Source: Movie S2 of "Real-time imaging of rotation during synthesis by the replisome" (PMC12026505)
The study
The authors rebuild the bacteriophage T7 replisome from purified proteins (polymerase gp5-trx, helicase-primase gp4, ssDNA-binding gp2.5) on single 27-kb forked DNA molecules and ask how it copes with a topological barrier. No cells are present.

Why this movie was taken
DNA is tethered to the coverslip at both ends and bowed into an arch (parental plus leading strand) by continuous flow across it, directed down the image, so that the strands can be told apart. In Movie S2 the parental end carries many biotins and cannot rotate (constrained); in Movie S1 it has one biotin and can rotate (unconstrained). TIRF imaging of SYTOX Orange-stained DNA; colour (Batlow LUT) codes intensity only, dark blue low, pale pink high. Single panel, clock in mm:ss, 00:00 to 03:48, 20 frames. No scale bar is visible in the frames supplied.

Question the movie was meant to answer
How do the shape and brightness of the DNA, including any lagging-strand product, change over time during replication?

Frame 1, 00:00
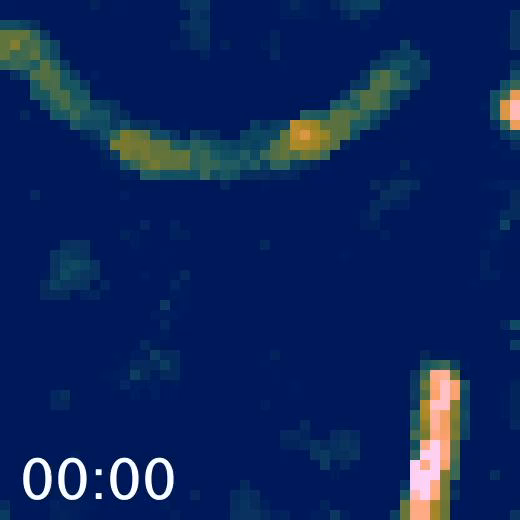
The system is a bacteriophage T7 replisome rebuilt on one forked DNA. The gp4 hexamer encircles the lagging-strand template, unwinds the parental duplex and makes primers. One gp5-trx polymerase extends the leading strand right at the fork, others extend the primers into Okazaki fragments, and gp2.5 coats exposed single strands. Each helical turn unwound must be compensated by rotation. A freely swivelling parental end releases that torsion, whereas a fixed end leaves positive supercoils ahead of the fork or, if the fork itself turns, intertwines the daughters behind it. This file is the paper's first supplement, which is described as the freely swivelling (unconstrained) molecule. In that case the lagging product should grow out of the arch and hang in the flow, whereas on a fixed end it should wrap around the arch.

SYTOX Orange intercalates into duplex, so double-stranded lagging product should appear as a stained tail trailing downstream from the fork, while gp2.5-coated DNA should stay dim.

At 00:00 the molecule is a continuous arch bowed by flow between its two attachments, one near the edge of view, with no tail, so no lagging product is resolvable yet. A compact bright spot on one arm marks locally concentrated DNA or dye: probably a chance fold or slack, less likely a fork with a short product or a plectoneme, which a swivelling end would let relax. One frame cannot decide. The brighter rod downstream is probably a separate, flow-stretched DNA.

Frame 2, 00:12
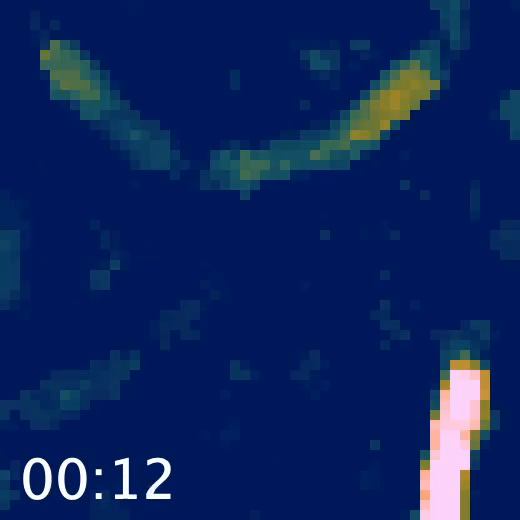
The replisome has not yet made a resolvable lagging product: no stained tail trails downstream from the arch. That fits the kinetics, since coupled T7 helicase and polymerase move at roughly 150 nucleotides per second in other work (PMC8472574), so even an active fork would have copied less than 2 kb of this 27-kb DNA.

The compact spot has gone, and SYTOX signal is instead spread along the arm nearer one anchor. That weakens a stable fold or sizeable product at the fork; ordinary slack and thermal motion are the simplest cause. A dim gap now interrupts the bottom of the bow, but both arms keep their curve. A severed DNA would swing to lie along the flow, so the molecule is probably intact, with that stretch briefly out of the evanescent field or poorly stained. Uncoupled, single-stranded DNA is less likely this early.

The separate downstream DNA brightens without any connection to the arch, so its signal does not report replication here.

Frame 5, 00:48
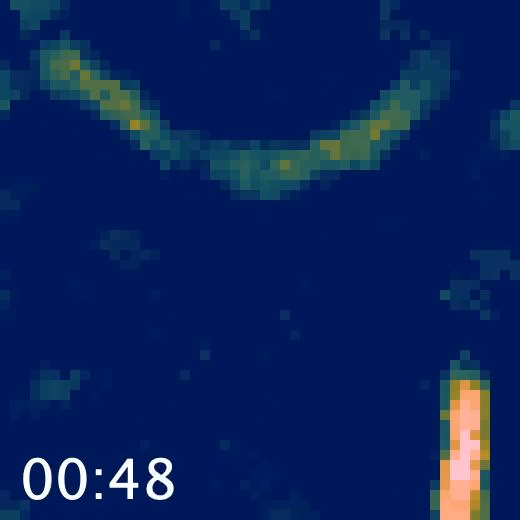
The arch stays intact and still carries no resolvable lagging-strand product. SYTOX staining is continuous again through the bottom of the bow by 00:24 and remains so to 00:48. The earlier gap was therefore transient, which argues against both a break and a lasting single-stranded stretch.

Bright patches form near one anchor and on the opposite arm, then spread out again by 00:48. DNA segments moving in the flow and in and out of the evanescent field could explain this. No compact domain persists or grows, so torsional build-up is not shown, and none would be expected if the parental end swivels.

At about 150 nucleotides per second (PMC8472574), a fork active since 00:00 would have copied about 7 kb, enough to begin showing as a stained tail. Its absence suggests replication has not started, has only just begun, or has left lagging DNA mostly single-stranded. The separate downstream DNA dims and partly recovers, so its earlier brightening was fluctuation.

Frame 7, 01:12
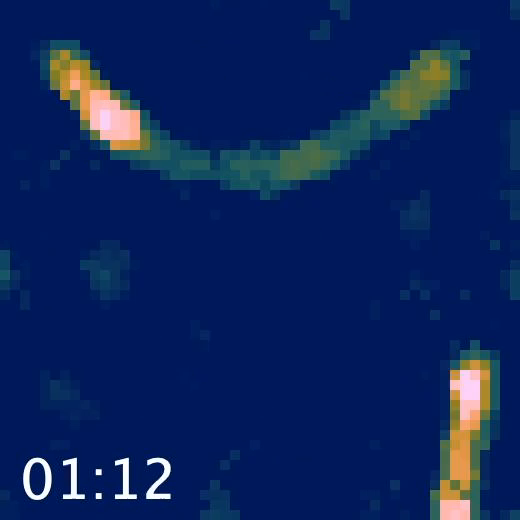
The replisome may now be starting to make duplex lagging product: extra SYTOX-stained DNA builds up on the arm near one anchor. Staining there is moderately raised by 01:00. By 01:12 it is much stronger, and its peak has moved inward along the arm, ending sharply where the dimmer arch begins. Okazaki fragments converting lagging template to duplex could do this, held compactly at an advancing fork and still too short to stretch into a tail. From the arch's length, the shift is very roughly 2 kb in 12 s, fast but of the right order for T7.

A plectoneme could also concentrate dye, but gathering much DNA from the arch should make its bow shallower, and the bow keeps its depth at 01:12. A small plectoneme or a fold entering the evanescent field remains possible, because the 00:00 spot vanished and the separate DNA also fluctuates strongly. Persistence, continued advance or an emerging tail would support replication.

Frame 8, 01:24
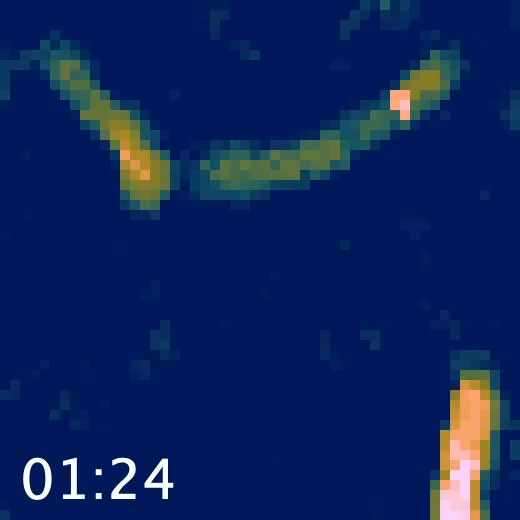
The replisome is probably still moving away from the near anchor and beginning to trail lagging-strand duplex. The SYTOX-rich region persists and its peak has moved further inward. It now ends in a blunt stub that hangs slightly below the arch, where Okazaki-fragment product pulled by flow should emerge. The arm behind it, presumably leading-strand duplex, has straightened into a corner there, as expected if a tail adds drag at the fork.

The shift, roughly 3 kb in 12 s, looks too fast for T7 synthesis alone, so flow or thermal motion probably contributes. The peak has also dimmed, so brightness does not yet measure product. A plectoneme or loop could also project downstream.

A dim gap sits just beyond the stub, on the parental side of the fork. Both arms hold their oblique course, so the DNA is probably unbroken. Since that stretch should still be unreplicated duplex, it has probably lifted out of the evanescent field near the loaded junction and is unlikely to be single-stranded. The small new spot on the opposite arm is unproven.

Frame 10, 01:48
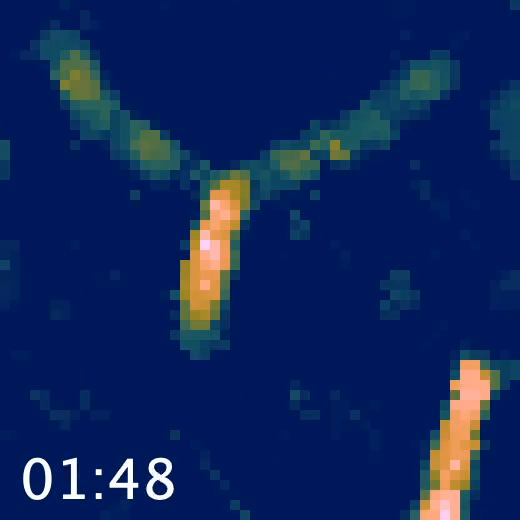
The replisome is now clearly making duplex lagging-strand DNA: the stub at 01:24 becomes a short tail by 01:36 and a long, SYTOX-bright tail trailing along the flow by 01:48. Its junction with the arch, the fork, moves farther from the near anchor, lengthening the leading-strand arm at the expense of the parental arm. A plectoneme or loop is now unlikely, because the arch keeps roughly its length while the tail grows: duplex is added, not borrowed. Faint staining joins both arms at the fork, supporting an unbroken molecule, and tail drag probably pulls the bow into a V.

By arch length, the fork gains roughly 5 kb in 24 s, within about twofold of published T7 rates. The tail lengthens faster, so some earlier product probably uncoiled, or gp2.5-coated gaps filled in. By 01:48 the tail holds about twice the total signal of the leading-strand arm, although both daughters copy the same stretch. Looser stretching of a free-ended strand is therefore not enough; the tail probably also lies nearer the surface. The fork shows no stall and the product hangs free instead of wrapping the arch, as expected if the parental end swivels and the fork itself need not turn.

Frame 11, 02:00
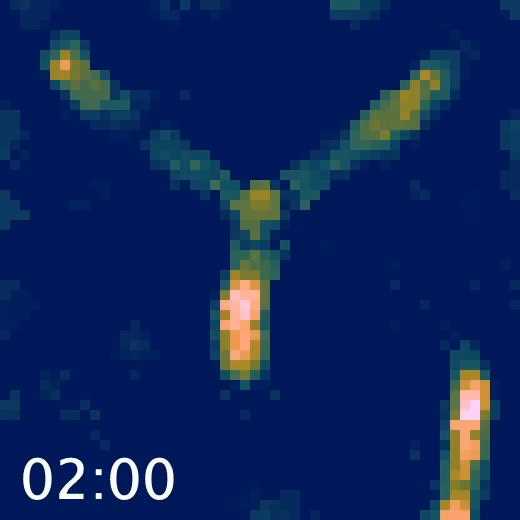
The replisome keeps advancing, and the lagging strand it has just released is possibly still incompletely converted to duplex. The fork moves farther from the near anchor, so the leading-strand arm lengthens by roughly 1-1.5 kb in 12 s. That matches published T7 rates, and with torsion free to escape through a swivelling parental end no topological stall is expected, though one interval is noisy.

The tail barely lengthens and its total signal does not rise, but its SYTOX-bright segment now lies well away from the fork, joined to it by a dim, narrow neck. Older duplex has probably been carried outward as new lagging strand emerged, with the neck perhaps holding gp2.5-coated gaps awaiting Okazaki synthesis. Loss from the evanescent field fits as well, because both duplex arms also dim beside the fork and the leading-strand arm carries a faint gap resembling earlier transient ones. The modest bright spot at the fork may be a nascent fragment or simply where the three arms meet. The deepened V shows the DNA still carries the tail's drag, so it is probably intact.

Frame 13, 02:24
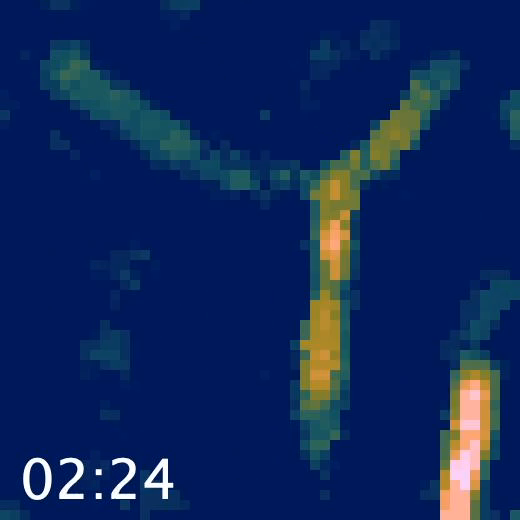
The replisome keeps advancing without a stall, and its lagging strand becomes stained all the way back to the fork. The fork moves steadily toward the far anchor: the leading-strand arm lengthens as the parental arm shortens by a similar amount, leaving total arch length nearly unchanged. Scaling the arch to 27 kb gives roughly 3.5 kb in 24 s, near 150 bp per second and close to published T7 rates. A swivelling parental end would let the fork keep this pace by shedding torsion ahead of it.

By 02:12 the dim neck has acquired SYTOX signal, and by 02:24 the tail is stained along its whole length. Okazaki synthesis across gp2.5-coated gaps could do this, but the tail's total signal rises only by about 15%, so much of the change is existing duplex redistributing. The tail extends mainly after 02:12, outpacing the fork, as its bright distal mass spreads into a longer, dimmer strand. Compact product has probably uncoiled in the flow, so this dimming need not mean lost DNA. The faint leading-strand stretch behind the fork is probably thinly stained or out of focus.

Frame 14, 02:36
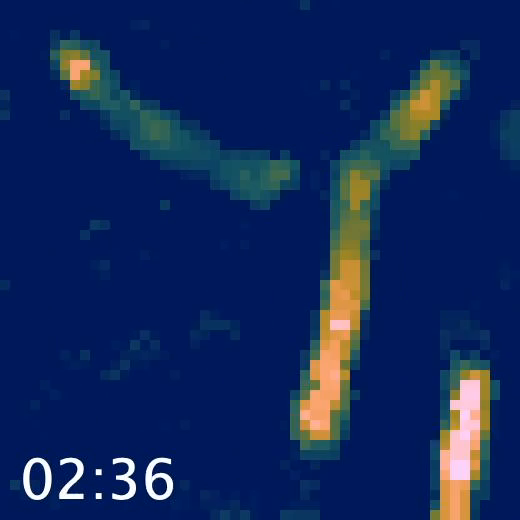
The replisome keeps advancing at an ordinary rate. The fork shifts further toward the far anchor, shortening the parental arm by very roughly 1.5 kb in 12 s, again near published T7 rates and without a topological stall.

The lagging tail hardly lengthens, but SYTOX signal rises over its distal half, and the faint end seen at 02:24 is now bright. Okazaki synthesis filling gp2.5-coated gaps could add duplex this way. However, the leading-strand arm, which has no such gaps to fill, brightens by at least as large a fraction. A shared cause, the whole molecule dropping closer to the surface, is therefore the likelier explanation for most of it.

The unstained stretch in the leading-strand arm is darker and now lies right beside the fork, while the DNA it occupied earlier is stained. That weakens my reading of a fixed, thinly stained region. Leading template left single-stranded as gp4 outruns its polymerase is possible, but a similar gap lay ahead of the fork at 01:24 and 01:36, in unreplicated duplex. DNA lifted out of the evanescent field beside the loaded junction explains both. The arm still points to the fork instead of swinging with the flow, so it is probably unbroken.

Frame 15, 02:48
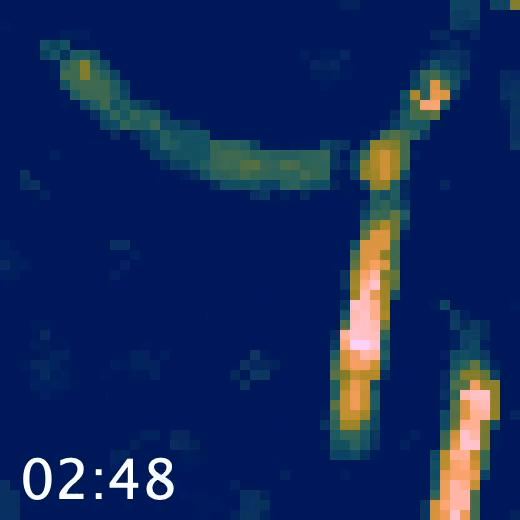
The replisome keeps moving toward the far anchor with no sign of a stall. The parental arm shortens and the leading-strand arm lengthens by very roughly 1.5-2 kb in 12 s, again near published T7 rates.

The unstained stretch travels with the fork, narrowing slightly as leading duplex advances behind it. At roughly 1-2 kb it is far longer than the single nucleotide separating coupled T7 helicase and polymerase in other work (PMC4460406). A widening gap, expected if gp4 ran away from a stopped polymerase, is not seen, so DNA lifted from the evanescent field at the junction is the likelier cause.

The lagging tail barely lengthens and its total signal hardly changes. Its SYTOX peak now lies nearer the fork while the distal part dims, so the brightening at 02:36 was probably mostly altered stretching or height, not gap filling. A dim neck reappears below the fork, possibly newly released gp2.5-coated lagging strand awaiting Okazaki synthesis.

A compact spot on the dimmer parental arm is probably another passing fold or height change, since similar spots have come and gone and a swivelling parental end should not build plectonemes.

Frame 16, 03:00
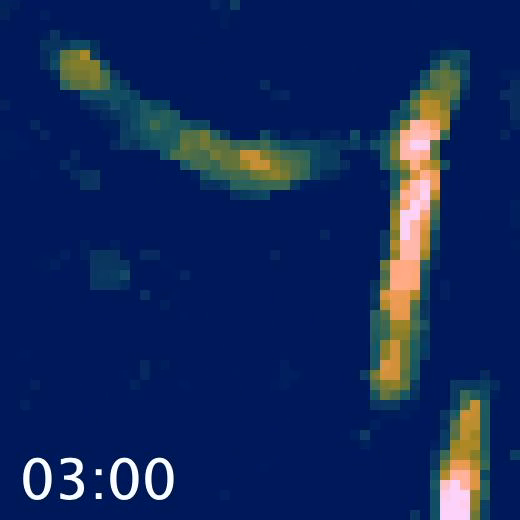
The replisome keeps advancing into the last part of the parental duplex. The fork moves toward the far anchor, shortening the parental arm by very roughly 2 kb in 12 s. That is somewhat above the recent pace but within measurement noise, and again shows no stall.

SYTOX now fills the dim neck below the fork, and the tail is brightest near the fork. The tail's total signal rises by only a few percent while the tail shortens by about a tenth. Partial recoil packing existing duplex more densely near the fork therefore explains most of the change, and Okazaki synthesis across gp2.5-coated gaps can account for only a small part of it.

The poorly stained stretch of leading-strand arm beside the fork is wider, reversing its narrowing at 02:48. Faint staining still bridges much of it, so lifted DNA fits better than gp4 outrunning a polymerase at a fork that keeps its pace. The parental arm's compact spot is no longer separate; it has dispersed or met the fork, so it is weak evidence for a plectoneme.

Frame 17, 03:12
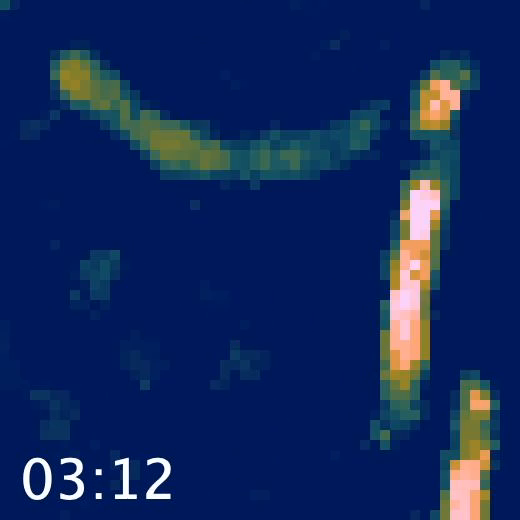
The replisome is nearing the end of its template. The bright junction has climbed most of the way to the far anchor, leaving very roughly 2 kb of parental duplex, while leading-strand duplex now forms nearly the whole arch. Another 2 kb or so in 12 s shows no slowing even as the parental arm becomes short. A swivelling end explains this: the last parental turns can be shed at the anchor, whereas in other work rising torque slows T7 replisomes and makes them pause (PMC12658067).

The leading-strand arm now curves up toward the fork as a smooth bow, probably because the nearby anchor carries most of the tail's drag. Its unstained gap has narrowed, again arguing against gp4 running away from a stopped polymerase.

The lagging tail extends again, by more than the fork advances, supporting partial recoil at 03:00. A faint neck reappears below the fork, as at 02:00 and 02:48. Newly released, gp2.5-coated lagging strand awaiting Okazaki synthesis could recur this way, though tension or height could also dim it.

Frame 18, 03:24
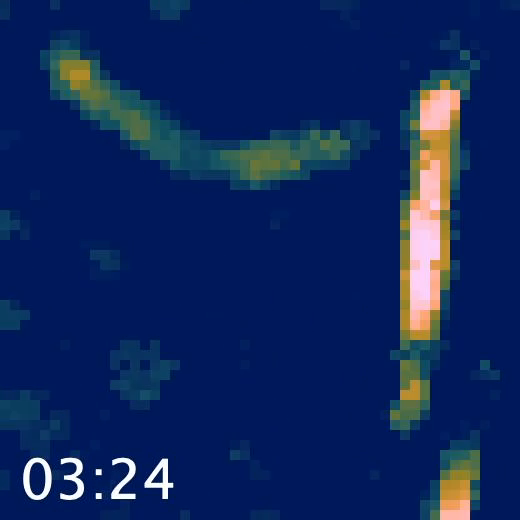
The fork has either paused or reached the last stretch of template that can be resolved. Its bright junction stays beside the far anchor, with about the same very roughly 2 kb of parental duplex left, after steady gains of 1-2 kb per 12 s. At that pace the fork would be reaching the template's end about now, so it may be finishing rather than stalling. Torsion is an unlikely cause where the parental end swivels, and one interval so close to the anchor cannot separate a pause from measurement error.

The lagging strand's dim neck fills with SYTOX for a third time. The tail's total signal rises by about a sixth while the leading-strand arm does not brighten, so Okazaki polymerases catching up across gp2.5-coated gaps are better supported here than before. The tail's free end hardly moves, but its bright segment shifts toward the fork and a dim break opens distally, so redistributed or height-shifted DNA probably contributes.

The leading-strand gap widens slightly without visible fork advance, which gives no support to gp4 outrunning its polymerase. The arm keeps its bow, so it is probably still attached.

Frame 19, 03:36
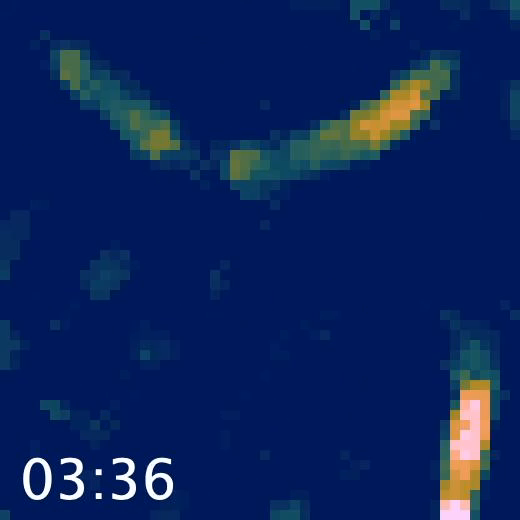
The lagging-strand daughter has probably come free, leaving the leading-strand daughter held at both ends. The whole tail is gone within 12 s, too abrupt for dimming or gradual shortening, and the surviving arch now runs up to the far anchor with the length and depth of bow the molecule had before replication. Run-off fits best: the replisome copies the last parental DNA and the unattached lagging strand washes away. Finishing about 2 kb in 12 s would match the earlier pace. The tail could instead have snapped at the fork or at a gp2.5-coated gap.

SYTOX now fills the leading-strand gap beside the former fork, so lasting uncoupling is unlikely. The brighter arm there may be relaxed duplex or residual product. A new dim gap low in the bow resembles earlier transient ones.

Clean release is what an unconstrained parental end predicts, since without fork rotation the daughters are not intertwined, though breakage would also allow it. The downstream DNA's extra length could be released tail snagged there, or fluctuation.

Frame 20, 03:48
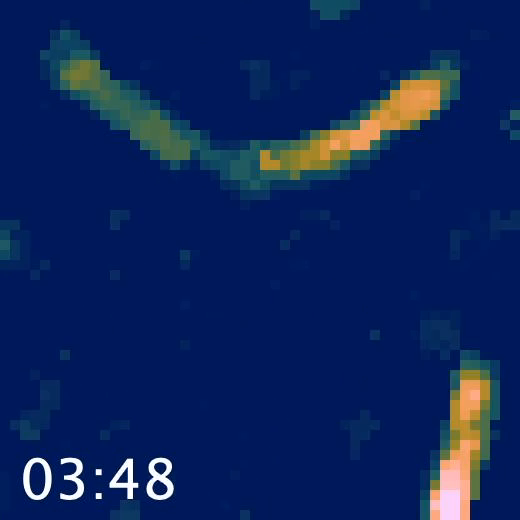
The leading-strand daughter remains tethered at both ends after replication, and the lagging-strand daughter has not returned. A second frame without any tail makes brief lifting out of the evanescent field less likely and supports real loss, by run-off or by breakage. The arch keeps its smooth, symmetrical bow, with no V-shaped pull from a tail, as expected once flow drags on only one duplex.

SYTOX now spans the bottom of the bow, so the gap at 03:36 was transient, not a break or lasting single-stranded DNA. Staining also strengthens and spreads toward the bottom along the arm near the former fork, beyond what that arm showed before replication. DNA closer to the surface or less stretched could explain this; residual lagging product lying along the daughter is also possible, but product wound around it is not expected where the parental end swivels.

The downstream DNA loses its extra faint length, making fluctuation likelier than a snagged tail. Overall, the fork crossed most of the template at a steady pace without a lasting stall, with its product hanging free in the flow, as expected for the unconstrained molecule.

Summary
A purified T7 replisome copied most of one tethered 27-kb DNA. The gp4 helicase separates the parental strands, one gp5-trx polymerase extends the leading strand, and others convert gp2.5-coated lagging strand to duplex through Okazaki fragments.

The arch carried no resolvable product until about 01:00. SYTOX-rich DNA then built up on one arm, hung from the arch as a stub at 01:24, and became a long tail by 01:48. From 01:24 to 03:12 the fork crossed from roughly 8 kb to within about 2 kb of the far anchor. That is a steady 150 bp per second, close to published T7 rates (PMC8472574). The leading-strand arm lengthened as the parental arm shortened, so the arch kept roughly its length. At 03:24 the fork paused or was finishing. By 03:36 the tail was gone, through run-off or breakage, and the leading-strand daughter remained tethered with its original bow. No persistent plectoneme or lasting stall appeared, as expected if a swivelling parental end releases the torsion.

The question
The movie answers the question clearly for shape, less so for brightness. Replication turns a plain arch (00:00) into a Y. Its junction moves toward the far anchor, with a lagging duplex tail that reaches most of its length by 02:24 (01:24 to 03:12). The molecule then returns to an arch (03:36, 03:48). This is almost certainly the unconstrained molecule. Its tail hangs free in every frame from 01:36 to 03:24, whereas in the paper's other movie, of the constrained molecule, the tail repeatedly collapses back onto the arch, which the authors read as wrapping by fork rotation.

The tail's total signal grows about fourfold from 01:36 to 03:24 as the fork advances, so it follows product broadly. It is not a measure of DNA synthesized. From 01:48 the tail holds about twice the signal of the leading-strand arm although both daughters copy the same stretch, so looser packing alone cannot explain its brightness. A free-ended strand probably also lies nearer the surface, as the similarly bright, separate downstream DNA may. Single intervals also change with tension and height.

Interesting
1. The lagging strand repeatedly shows a dim neck below the fork (02:00, 02:48, 03:12) that later fills. Bursts of Okazaki synthesis behind a steady helicase could cause this, but total tail signal rises little when the first two necks fill, so redistribution of existing duplex explains much of it. Only the filling at 03:24 brings a clear rise in tail signal without brightening of the leading-strand arm. Confidence is low. Labelled gp2.5 should mark the neck and leave as SYTOX enters; omitting ribonucleotides for priming should abolish filling.

2. A poorly stained stretch of the leading-strand arm travels with the fork (02:36 to 03:24) and is gone by 03:36. It is probably DNA lifted from the surface beside the loaded junction: a similar gap lay ahead of the fork, in unreplicated duplex, at 01:24 and 01:36. Helicase-polymerase uncoupling is unlikely at a fork that keeps its pace. Labelled gp4 and gp5, with deeper illumination, would separate the two.

3. After the tail disappears, the arm near the former fork is brighter than the rest of the daughter (03:36, 03:48). Looser stretching, a lower height or residual lagging DNA could explain this. Confidence is low. Intertwining is not expected with a swivelling end; longer imaging and type II topoisomerase would test for it, and flow reversal would test stretching.

